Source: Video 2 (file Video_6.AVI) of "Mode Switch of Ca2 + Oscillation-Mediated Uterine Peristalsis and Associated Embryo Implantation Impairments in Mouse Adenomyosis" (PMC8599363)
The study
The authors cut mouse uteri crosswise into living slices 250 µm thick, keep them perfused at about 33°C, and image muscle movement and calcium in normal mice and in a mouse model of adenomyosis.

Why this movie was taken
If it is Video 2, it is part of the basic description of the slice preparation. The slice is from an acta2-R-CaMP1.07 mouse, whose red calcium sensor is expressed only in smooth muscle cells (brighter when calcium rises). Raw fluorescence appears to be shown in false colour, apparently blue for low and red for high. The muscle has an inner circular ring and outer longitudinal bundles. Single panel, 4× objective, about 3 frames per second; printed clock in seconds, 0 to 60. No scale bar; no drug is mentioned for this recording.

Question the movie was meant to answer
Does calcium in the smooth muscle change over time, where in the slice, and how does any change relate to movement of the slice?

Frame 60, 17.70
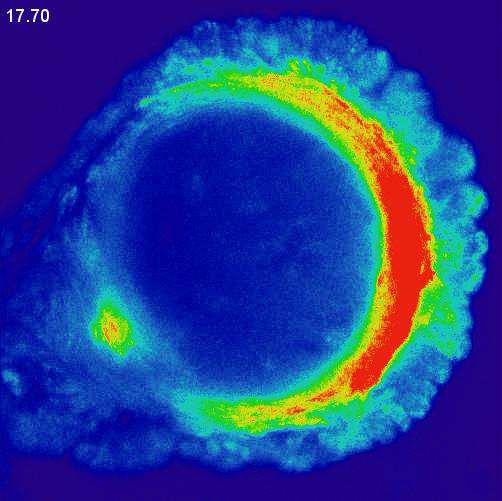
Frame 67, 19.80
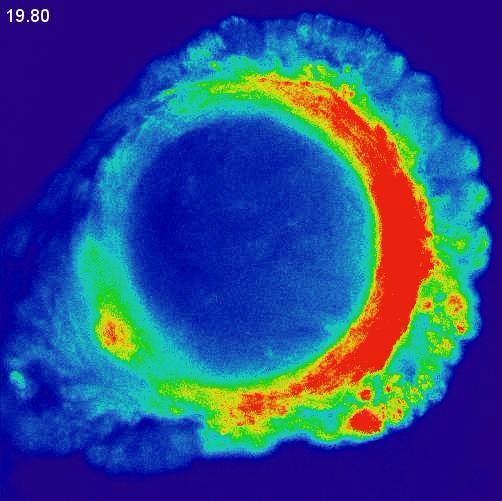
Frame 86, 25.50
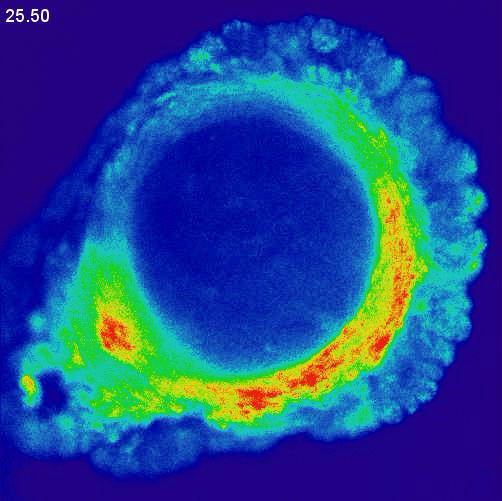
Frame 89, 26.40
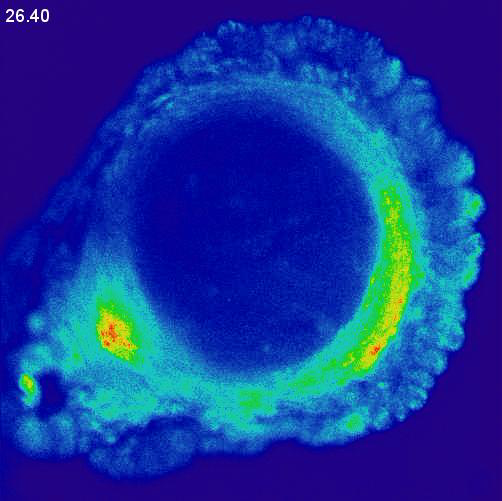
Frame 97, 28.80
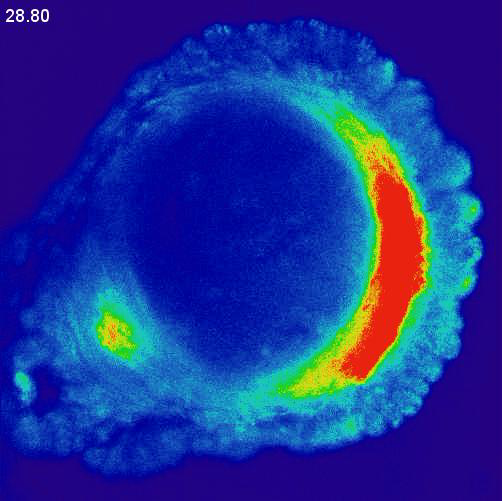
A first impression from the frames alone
A small intermediate bundle repeatedly lights between ring and outer bundle: a candidate bridge with a delay near 0.9 s. Seen: at 18.6-20.4, 30.6-33.0 and 41.1-42.9 s a small, sharply outlined bright unit lies between the lower arc and the same large outer bundle, in nearly the same place each time. The lower arc is active by 17.7, 28.8 and 39.6 s. The large bundle is not clearly active then but becomes so by 18.6, 29.7 and 40.5 s, so the lag is up to about 0.9 s each time, although the ring conducts over much of its circumference in about 0.3 s. Established: muscle bridges between the layers have been described in mouse and rat uterus (cited in the notes). Inference: this unit may be such a bridge, a narrow, slow, reproducible connection feeding a much larger bundle. Calcium recordings of a bridge working at the moment layers couple would be useful.

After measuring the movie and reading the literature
A delayed muscle bundle, but no proven bridge
In one living slice of mouse uterus, a small muscle unit and a larger outer muscle bundle lit up with calcium after the inner muscle ring in three of three bursts, the larger one 0.7 to 0.9 seconds late, but the small unit's lead over the larger bundle was too short and too uncertain to show that it acts as a bridge.

Two tests that the bridge needs cannot be run here: tracing continuous muscle in depth, and cutting the unit. The third, firing order, is limited by 0.3 s frames and did not give a clear answer.

The first reader saw a small bright unit between the circular ring and the largest outer bundle. It is there in 3 of 3 bursts, at one site in one slice, in the same tissue position as the edge moves. The delay is also real: the large bundle reaches half its rise 0.72, 0.92 and 0.90 s after the nearby ring (0.72, 0.92, 0.87 s with jittered regions). No frames are repeated. Peaks are clipped, so I used rising phases.

A bridge should fire after the ring and before the bundle it feeds. Uncorrected, the unit leads the bundle in 3 of 3 bursts, by 0.34, 0.03 and 0.19 s. But it sits nearer the ring, whose glare lifts neighbouring tissue early. With flanking tissue subtracted from both, the lead is 0.15, -0.04 and 0.13 s, and the range clears zero, barely, in only 1 of 3. In frame 99 the bundle is the brighter of the two (162 against 148); in frames 61 and 136 the unit is. The sequence is unresolved, not disproved.

A faint column towards the bundle stands out from both sides at the onset of burst 1 (frames 59-60) but not from its left side in frames 61, 99 or 136. When the ring re-fires in burst 1, neither unit nor bundle responds fully. That suits a failed relay, but also simple refractoriness. A neighbouring outer bundle responds strongly in 2 of 3 bursts and hardly in the third, so patchy late recruitment is not peculiar to this pair.

The simplest account, inferred, is a small muscle bundle or cut strand of the connecting mesh recruited with its larger neighbour.

The only other calcium movie shows no comparable unit; three others opened are contraction movies. The paper plots calcium as ring averages and whole-slice snapshots; the passages and figures viewed report no layer delay or bridge. Connecting muscle is already described in mouse (PMC7237439) and pregnant rat (PMC6046083); the mouse paper asks for calcium imaging. What remains new is one delayed calcium time course at one site: a lead for faster imaging and a focal cut, not a demonstration.

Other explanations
A. Serial bridge ring -> unit -> large bundle, about 27%. For: position in line; unit first in 3 of 3 uncorrected; a faint column between unit and bundle brighter than both sides in frames 59-60 (84 vs 66/56; 109 vs 85/72). Against: lead essentially zero in burst 2 and under a frame in all after correction; column no brighter than its left side one frame later and in the other bursts (frame 61 103 vs 113; 99 112 vs 114; 136 108 vs 122). When the ring re-fires at about 22.5 and 24.3 s, neither small nor large responds fully (re-fire maxima 145 and 157, against 244 and 254 or more): fits relay failure, but also refractoriness of both.
B. Ring glare making the unit, about 5%. Glare does advance its apparent onset (flanks half-rise 17.52, 29.02, 40.13 s), but a sharply bounded flank-subtracted bump of about 130-150 index units stays in 3 of 3.
C. Large bundle excited out of plane, the unit a side branch, about 7%: not excluded by one focal plane.
D. Motion bringing a constantly bright structure into view, about 1%: both structures brighten and darken in tracked positions.

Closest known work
Nearest: PMC7237439 (opened in passages), light-sheet of non-pregnant mouse uterus: a mesh-like middle muscle layer connects longitudinal and circular layers. Same: muscle between the layers, same species and state. Differs: fixed, cleared tissue, no activity; it says calcium imaging should be done. Left as new: only a calcium time course at one such position, with a ring-to-bundle delay in 3 of 3 bursts of one slice, and no proof that this unit belongs to the mesh.
PMC6046083 (opened in passages), late-pregnant rat: numerous muscle bridges join the layers, with electrode maps of initiation. Differs: pregnant rat, electrodes and histology, not calcium in a bridge.
PMC10973447 and PMC4503816 seen in search only, not opened. Search covered openly licensed titles and abstracts; older electrophysiology may be missed.

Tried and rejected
Shortest-path colour recovery failed, replaced by hand-picked anchors: ordered, not linear in fluorescence. Correcting only the unit for glare was unfair to it, so both were corrected, with similar results. The faint column as evidence of a link was largely rejected: it beats both flanks only at the onset of burst 1. Failed re-firing as proof of gating was rejected: refractoriness fits equally. A claim that the bundle is at least as bright as the unit holds for frame 99 and not for frames 61 or 136. Video 1 showed no matching unit.

